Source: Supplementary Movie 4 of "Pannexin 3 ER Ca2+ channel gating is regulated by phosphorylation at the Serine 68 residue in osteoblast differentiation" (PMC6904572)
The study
The authors ask how the channel protein Pannexin 3 (Panx3) is controlled in C2C12 cells, a mouse line that can be driven to become bone-forming cells. They test candidate phosphorylation sites, including serine 68, and the role of extracellular ATP.

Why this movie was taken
It belongs to a set of three FRET movies, with and without the ATP-degrading enzyme apyrase or with a serine 68 mutant. Here living C2C12 cells carry normal Panx3 tagged with CFP (CFP-Panx3) and with YFP (Panx3-YFP), are given ATP, and receive no apyrase. Only the donor, CFP, is deliberately excited (458 nm). Cyan is CFP emission; green is YFP (acceptor) emission. More green relative to cyan is read as more energy transfer, meaning the tags are closer or differently oriented. Single confocal plane through the middle of the cells, one merged panel, 14 frames. Imaging is described as lasting 30 s after ATP; the frame interval, the exact frame of ATP addition and the scale are not given.

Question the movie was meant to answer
Does the balance of cyan and green signal in these cells change over time with ATP, and if so, where and when?

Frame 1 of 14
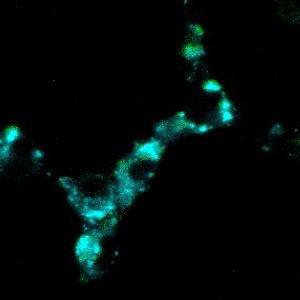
Pannexin 3 (Panx3) subunits assemble into large-pore channels that, in other work on bone-forming cells, release ATP at the plasma membrane and leak calcium from the ER. Released ATP can act on surface P2 receptors and so feed back on the channels. Both Panx3 ends face the cytoplasm, so when CFP-Panx3 and Panx3-YFP share a channel, CFP can pass energy to YFP. A gating movement or a change in subunit packing could alter that transfer, and the experiment asks whether extracellular ATP, left intact without apyrase, does so.

At the outset, CFP emission dominates in a connected group of C2C12 cells. Panx3 surrounds two dark, rounded spaces, probably nuclei, and concentrates in patches beside them and in a rounded mass at one end of the group. This suggests a large ER/Golgi pool, although without a membrane marker the mid-cell plane cannot cleanly separate it from surface channels. YFP emission is already relatively stronger in two clusters at the far end of the chain and along some cell edges, so the starting balance is uneven. That may reflect local packing, unequal expression of the two tags, or CFP bleed-through and slight YFP excitation. Whether ATP has already arrived is unknown, so this frame is a reference rather than a proven resting state.

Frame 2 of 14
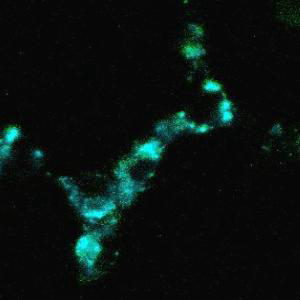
Panx3 stays where it was: the perinuclear patches, the rounded mass and the chain of bright clusters keep their shapes and positions, so no channel trafficking or cell-shape change is visible over this interval. The emission balance leans only slightly toward YFP, with CFP down and YFP up by about 2% each across the Panx3-bearing area. The lean is clearest beside the middle cell's nucleus and at the tail of the rounded mass, is smaller in the dense pools, and is absent from the two outermost process clusters.

If real, a shift without relocation would fit subunits changing conformation or packing within existing channels. The evidence is weak, though: the cell-free background also lifts, equally in both emissions, which suggests a change in detection or display at low signal, just where thin cytoplasm is most affected. A faint neighbouring cell brightens mainly in YFP, beyond that lift. One step this small cannot yet be called an ATP response; a sustained rise, with CFP falling in the same places, would strengthen it.

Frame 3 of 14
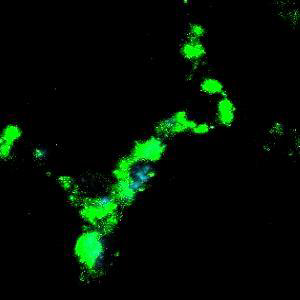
Panx3 now gives a strongly YFP-dominated signal in every bright pool, including the rounded mass, the perinuclear patches, the process clusters and the separate cell to the side. CFP falls in the same places, by about 60% in the rounded mass and up to 85% in the process clusters, and the pools barely move. Reciprocal change without relocation is what greater energy transfer would produce, probably by bringing the tags of neighbouring subunits closer or reorienting them within existing channels, perhaps as ATP acts.

The change is hard to explain by FRET alone. ATP does not readily cross membranes, so intracellular Panx3 would need a relay, such as P2 receptors, calcium or kinases, yet all pools switch within one interval. The size is also unusual: a purpose-built CFP-YFP sensor changes its whole emission ratio by only about 30% (PMC2271053), whereas the ratio here rises nearly fivefold. YFP signal reaches its ceiling over a fifth of the Panx3-bearing area, and the remaining CFP hardly follows where Panx3 was dense, so altered detection or display is likely. CFP-biased signal newly appears in the middle cell's presumed nuclear space, probably an image artefact. The margin-first pattern hinted at in frame 2 finds no support here.

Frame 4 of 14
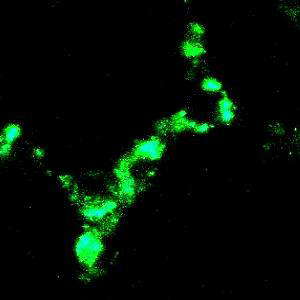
Panx3 keeps a YFP-biased balance overall, but part of the previous shift reverses: CFP emission returns in the cores of the densest pools, including the rounded mass, the perinuclear patches, two process clusters and the separate cell. Their rims and the thinner cytoplasm stay YFP-dominated. The pools hold their places, so channel redistribution does not explain it.

If this is FRET, some tagged subunits may have relaxed to a looser or differently oriented packing, while transfer remains above the starting level. Rims need not mean surface channels, however. Recovery follows signal density, even in separate cells, so unequal saturation of the two channels or altered detection could produce the same core-rim pattern without a conformational difference.

The CFP-biased signal in the middle cell's presumed nucleus is gone, leaving it dark again; it was probably an image artefact, not Panx3 entering the nucleus. Near-complete donor loss was therefore brief, and only the broader YFP bias has persisted so far.

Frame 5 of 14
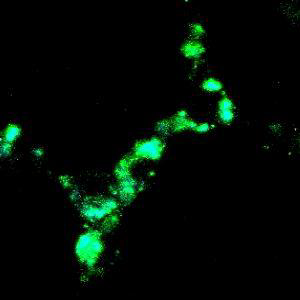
Panx3 continues to drift back toward CFP, more gradually than it swung to YFP in frame 3. CFP-rich cores widen in the middle cell's large perinuclear patch and the rounded mass, and CFP now also returns in moderately dim places: the lower perinuclear strand and, faintly, the narrow bridge toward the process. The sparsest cytoplasm, including the dim part of the separate cell, shows no such gain; its YFP weakens while CFP stays at its low. The main pools stay put. If this is FRET, fewer subunits in the denser regions now hold their tags in the high-transfer arrangement, perhaps because the channels are relaxing or desensitising.

Recovery still follows signal density, as in frame 4. A fixed amount of signal being subtracted from CFP would leave dense pools least affected and thin cytoplasm nearly empty, so detection drift remains a strong alternative. The outermost process clusters remain YFP-biased, as they were at the start, which probably reflects a standing difference in tag ratio or packing. Two frames of partial reversal argue against a stable, saturated ATP response so far.

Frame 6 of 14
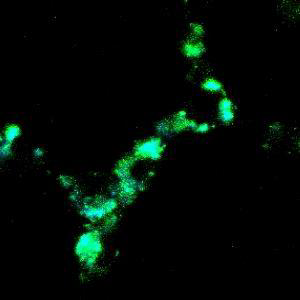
Panx3 drifts a third step back toward CFP, with no new swing toward YFP. The change is clearest in moderately sparse Panx3: the strand beside the middle cell's nucleus, the cytoplasm around the lower nucleus, and the narrow bridge to the process all lose YFP bias, and small CFP-rich patches appear along their edges. The paired process clusters and the perinuclear patches also shift, more modestly, while every pool keeps its place.

If this is FRET, tagged subunits are probably still leaving the high-transfer arrangement, as relaxing or desensitising channels might. The change is reciprocal in these regions: CFP rises by about a fifth to a quarter as YFP falls. Less transfer would do this, but so would bleaching of YFP that had been accepting energy, or drifting detection, since the faintest cytoplasm still shows almost no CFP recovery. The outermost clusters remain YFP-biased but dim slightly at their margins. So far the system shows a brief YFP peak followed by gradual partial reversal, not a sustained ATP-driven state.

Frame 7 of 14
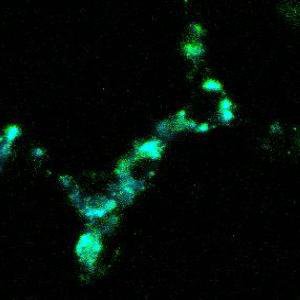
Panx3 takes a larger step back toward CFP, and donor emission now clearly rises in the sparse cytoplasm. CFP-biased signal fills the arms around the lower nucleus, the lower perinuclear strand of the middle cell and the bridge to the process, while YFP weakens there and the pools keep their places. Such reciprocal change fits fewer tagged subunits in the high-transfer arrangement, probably through looser packing or reorientation within existing channels.

The cell-free background lifts slightly too, so part of the dim CFP gain may be detection or display. The thinnest regions gain proportionally most now, having lagged behind the dense cores, which is also what would follow if a fixed loss of CFP signal across the whole image were easing.

Recovery is uneven, since the strand beside the middle cell's nucleus and the outermost process clusters remain YFP-biased. That could reflect local tag ratio or packing. Overall, Panx3 is moving toward its CFP-dominated starting balance rather than holding an ATP-driven state.

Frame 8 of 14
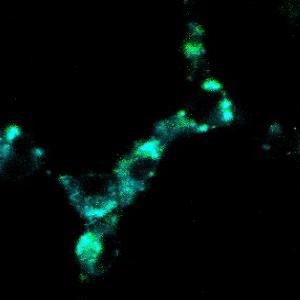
Panx3 continues back toward CFP, and the shift now reaches places that lagged. The strand beside the middle cell's nucleus, still YFP-biased one frame ago, becomes mixed, and CFP rises in the outermost process clusters, in the tail of the rounded mass and in the dim cytoplasm of the separate cell. The pools stay put. If this is FRET, more subunits are leaving the high-transfer arrangement within existing channels, some later than others. The strand's delay therefore looks less like the fixed tag ratio or packing suggested in frame 7.

Cell-free background falls as dim CFP rises, so a uniform lift in background cannot explain this gain, although altered detection or display and YFP bleaching remain possible. The larger of the two outermost clusters stays YFP-dominated, and the rounded mass stays mixed while losing more of its YFP excess. Across the cells CFP is now back to roughly nine-tenths of its starting level, in thin and dense regions alike. Without a new swing toward YFP, Panx3 shows no sustained ATP-driven rise in transfer here.

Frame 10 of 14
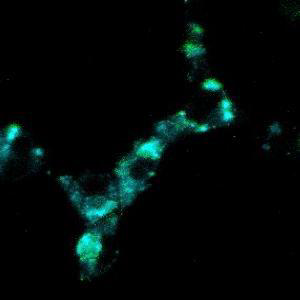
Panx3 edges further toward a CFP-dominated balance, but now only because YFP falls; CFP emission has stopped rising and slips slightly. The larger outermost process cluster, which has lost YFP bias at each step since the swing, becomes mixed, with CFP most evident on one side. The strand beside the middle cell's nucleus, the bridge to the process and the rim of the rounded mass also lose YFP bias, while the dense perinuclear patches, already CFP-rich, change less. All pools stay in place.

If tagged subunits were still loosening or reorienting, CFP should rise as YFP falls. Its plateau, at about nine-tenths of the starting level, suggests that most of any relaxation is over. The remaining YFP loss fits acceptor bleaching or a slight focus or detection change at least as well. A fixed tag ratio, suggested earlier for the outermost clusters, cannot by itself explain the larger one's shift, though it may explain why both remain the most YFP-biased. No second ATP-like swing appears.

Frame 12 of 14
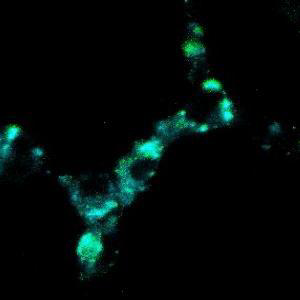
Panx3 stops drifting toward CFP and leans slightly back toward YFP. The larger outermost process cluster regains YFP signal in two small steps, the rounded mass becomes more YFP-mixed, and the strand beside the middle cell's nucleus brightens in YFP. The neighbouring process clusters, the middle cell's dense patch and the separate cell lean the same way, while the sparsest cytoplasm barely shifts and the smaller outermost cluster goes the other way. The pools keep their places.

If this is FRET, a few subunits may be returning to closer or better-aligned packing. The change is far smaller than the frame 3 swing, however, and CFP fades by a few percent across the cells, so gradual donor bleaching could produce part of it without any channel movement.

The regained YFP weakens frame 10's bleaching explanation for the earlier dip, since bleached acceptor would not normally recover. Because the lean appears in most dense pools at once, it is more than a fluctuation of one cluster, but it is not yet a second ATP response.

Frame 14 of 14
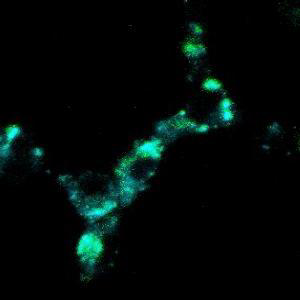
Panx3 keeps leaning slowly toward YFP, extending the small shift of frame 12 rather than reversing it. The strand beside the middle cell's nucleus becomes more YFP-rich at its upper end, the rounded mass, the dense perinuclear patches and the bridge gain YFP bias, and the lower strand only wavers. The larger outermost cluster dims a little but keeps its bias, and all pools stay put. The late shift comes mainly from CFP fading by 1-2% per frame while YFP holds, so slow donor bleaching explains it at least as well as a renewed rise in transfer.

Across the movie, the balance swings to YFP in every bright pool at frame 3, reverses until frame 10 without quite reaching its starting point, then creeps back toward YFP. If this is FRET, ATP may briefly have changed how subunits pack or orient within existing channels, with most then relaxing. But the very large, simultaneous donor loss still suggests a detection or display change. Without a known ATP frame, neither ATP dependence nor a role for serine 68 can be judged from this movie alone; the apyrase and mutant movies are the needed comparisons.

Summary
Panx3 forms large channels that, in other work, release ATP and leak ER calcium (PMC5426780). Their tagged ends face the cytoplasm, so CFP and YFP on neighbouring subunits can report packing or orientation. Panx3 begins CFP-dominated (frame 1), in perinuclear patches, a rounded mass and clusters along a process, with the outermost clusters already YFP-biased. After a faint lean in frame 2, every bright pool swings to YFP in frame 3 as CFP falls by about 60-85%. CFP returns to dense cores in frame 4 and spreads through thinner cytoplasm in frames 5-8, reaching about nine-tenths of its starting level. YFP keeps falling until frame 10; then the balance creeps back toward YFP as CFP slowly fades. The pools never relocate, so any real change occurs within existing Panx3 assemblies: perhaps brief tightening or reorientation, then relaxation. Imaging reportedly lasted 30 s after ATP, but without a frame interval or addition frame, events can be timed only by frame number.

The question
Partly. The balance clearly changes: it swings to YFP across all bright pools at frame 3, reverses through frame 10 without fully reaching its start, and drifts slightly toward YFP by frame 14. At the end most regions are again CFP-rich, but the dense pools are more YFP-biased than in frame 1, most clearly the rounded mass, the upper strand and the larger outermost cluster. The apyrase and serine 68 mutant movies show no such swing: their balance stays within a few percent while brightness slowly fades by about a fifth. That fits a need for ATP and serine 68, but each is one movie of different cells with almost no separate YFP signal, so it is not proof. The movie does not show that ATP caused the swing, or that FRET alone did. A purpose-built CFP-YFP sensor changes its ratio by about 30% (PMC2271053), against nearly fivefold here, and all pools change at once, so altered detection or display is a serious alternative. Deciding needs the ATP frame, unprocessed channel intensities with bleed-through correction, and repeats with matched settings.

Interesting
1. A faint neighbouring cell gives mainly YFP signal. It nearly doubles by frame 2, before the main swing, dips in frame 5, brightens again in frames 6-7 and ends dimmer than it began, with little CFP throughout. It may carry mostly Panx3-YFP; if so, its changes reflect detection or direct excitation, not FRET. Low confidence, because it is dim and at the field edge. Exciting YFP directly, and imaging cells with Panx3-YFP alone, would test this.

2. CFP recovery is graded by signal density: bright cores are half recovered by about frames 4-5, the larger outermost cluster and upper strand by frames 5-6, and thin cytoplasm and the small outermost cluster only by frames 6-7. The same grading appears in the separate cell. In frames 4-7, CFP looks like its starting pattern minus a fixed amount, as a shifted detection floor would give. If crowding sustained transfer, dense pools should instead have stayed YFP-biased longest. The order is clear, its cause uncertain. Donor lifetime imaging, which is less intensity-dependent, could decide.

3. Much Panx3 sits in stable, apparently internal pools, including the rounded mass. These could be ER/Golgi stores or overexpression aggregates, and any response there would need a relay from surface receptors. The pattern is clear, its identity a guess. ER, Golgi and surface markers, plus P2 receptor blockers or calcium chelation, would test both.

